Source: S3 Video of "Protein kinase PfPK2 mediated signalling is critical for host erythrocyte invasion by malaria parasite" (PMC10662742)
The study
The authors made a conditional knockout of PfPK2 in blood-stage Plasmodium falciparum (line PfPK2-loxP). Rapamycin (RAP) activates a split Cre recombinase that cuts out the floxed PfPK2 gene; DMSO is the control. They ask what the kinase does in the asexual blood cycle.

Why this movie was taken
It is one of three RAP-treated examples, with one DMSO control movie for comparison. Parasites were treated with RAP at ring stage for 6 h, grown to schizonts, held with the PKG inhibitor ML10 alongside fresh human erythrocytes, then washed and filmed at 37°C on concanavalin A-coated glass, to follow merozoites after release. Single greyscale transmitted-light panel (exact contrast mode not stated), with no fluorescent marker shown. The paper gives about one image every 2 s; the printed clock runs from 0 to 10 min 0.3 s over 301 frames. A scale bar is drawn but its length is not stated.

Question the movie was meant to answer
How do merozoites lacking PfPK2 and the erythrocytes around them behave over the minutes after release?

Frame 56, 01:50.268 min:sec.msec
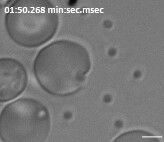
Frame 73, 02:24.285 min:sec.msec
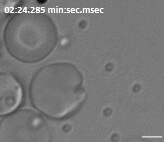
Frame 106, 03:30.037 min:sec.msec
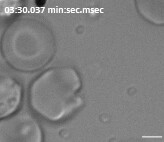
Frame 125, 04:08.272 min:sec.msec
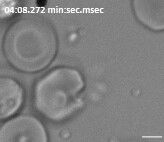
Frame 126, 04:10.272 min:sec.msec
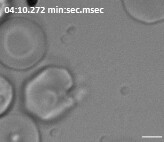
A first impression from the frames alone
One merozoite appears to hold a host dent for about eight and a half minutes without visible inward progress. Seen: a dark body lies in a cleft by 1:24, is clearly cupped at one depth around 4:34–6:16, and a fainter patch remains at the same site at 10:00. The host shifts while the body stays with it. Established: deformation and entry together normally take tens of seconds, and strong deformation needs the actomyosin motor (PMC4344246, PMC6030552). Inference: adhesion and initial force generation seem intact, while a later step such as apical secretion or tight-junction formation fails. The dent also outlasts the active phase, so the parasite may keep pulling, or the membrane may be held passively in a wrapped or cross-linked state. Those two possibilities have different molecular meanings.

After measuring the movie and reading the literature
Blocked malaria parasite stays lodged in red-cell dent
In one film, a malaria parasite from a culture treated to remove one kinase sits in a dent in a red blood cell for almost nine minutes without visibly getting in, and the authors already print this example in their Figure 4.

A merozoite normally dents an erythrocyte for about ten seconds and then enters. The question was whether a merozoite from the PfPK2-knockout culture instead sits in a dent for over eight minutes. The decisive tests are missing: no z-stack, no junction marker, no inhibitor, and no proof of gene excision in this parasite. The cause is therefore untested.

What is seen is one event. A dark body is distinct at the right rim from frames 38-40 (1:14), moves with the host, and is recognisable at 10:00. At frames 127-301 it does not move inward; its depth below the fitted outline falls by about 1 pixel per minute (interval 0.64 to 1.47). In the first minute the track is too noisy to judge, and frames 74-121 are out of focus.

The dent is not one steady state. A strong deformation at frames 18-26 relaxes at frames 27-37, and a lasting notch then appears. The second step is judged by eye, since my outline measure bridges the cleft. I also measured an apparent shrinkage and recovery of the host, but it jumps by 2.8 pixels when the microscope is refocused and the neighbouring cell is no stable control, so I withdraw it.

A long-held notch appears in none of the two other RAP movies. One shows a merozoite attached for minutes after a brief dent, and the other a lasting echinocyte. The single DMSO movie shows entry and recovery. This supports no general rule about knockout parasites.

My best explanation is arrest after deformation and close attachment (about 65%). It matches embedded merozoites under RON2 peptide and prolonged attachment without PKA. The main rival is partial entry or entry followed by ejection, known from motor mutants; the outward movement is compatible with it. Active and passive holding cannot be separated here, although relaxation of the first dent weighs against continuous pulling.

The source paper already reports this. Figure 4Ac is made from this movie, with the notch in stills to 7:46, and Figure 4C scores deformation without invasion. The text draws the same late-step conclusion and compares it with AMA1 loss and R1 peptide. Figure 4C also shows prolonged attachment in about a fifth of control merozoites. All that is added is a dwell time and the observation that an early dent relaxes before the lasting one.

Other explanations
1. Partial or complete entry with the parasite beside the rim, or entry then ejection (Type B failure in PMC7644091): about 15%. For: the body lies inside the outline at frames 38-40; net outward movement at frames 127-301; ejected merozoites usually stay attached; by Figure 4B about 40% of attached RAP merozoites invade. Against: open notch for minutes, no clear ejection or ring form seen. No z-stack.

2. Sustained active motor pulling: about 10%. For: one site, and motor-dependent deformation is established. Against: the first deformation relaxes, and the later notch becomes shallower. Not tested.

3. Merozoite over or under the rim, or an unrelated host fold: about 10%. For: single plane, a lasting fold in the DMSO host, focus changes. Against: the body and host move together and the notch is centred on it.

Separate from these: an unexcised merozoite that failed by chance. Figure 4C puts about 20% of attached DMSO merozoites in Prolonged attachment, and about none in Deformation (no invasion) (read by eye), so it cannot be excluded.

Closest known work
Nearest: PMC10662742 (source, opened in passages and Figure 4), the same event. Left as new: only the dwell time of about 8 min 45 s and the early dent that relaxes before the lasting one.

PMC6786871 (opened at passages): PKA knockout merozoites deform, stay attached for prolonged periods (43.5% against 10.2%) and rarely invade. Same phenotype, different kinase; no long-held notch described in the passages read.

PMC4344246 (opened at passages): RON2 peptide leaves some merozoites embedded in the surface, not becoming rings; hosts slow to recover under R1/RON2 peptide. Differs in using peptides.

PMC7644091 (opened at passages): motor mutants, with entry then ejection and continued attachment; the source of rival 1.

PMC6030552 (opened at passages): GAP45 loss abolishes deformation but not echinocytosis.

PMC4184798 (opened at passages): wrapping model with partially wrapped states; theory only.

PMC9712106 and PMC10393984 (opened at passages): deformation and commitment; no long-held notch found in the passages read.

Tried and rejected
Host contraction followed by recovery: withdrawn, because the radius jumps by 2.8 px at the refocus and the neighbour control is itself unstable. My first neighbour comparison covered only frames 70-195 and looked steadier than it is.

Outline-based notch depth: finds the early dent but bridges the later visible cleft.

Darkest-point track at frames 74-121: follows the lip of the notch.

A dent continuous from first contact: rejected, rim smooth at frames 27-37.

Late fading as loss of the parasite: not concluded, a free merozoite also fades.

Central ring at frames 112-126 as an internal parasite: a host dimple seems likelier; not tested.

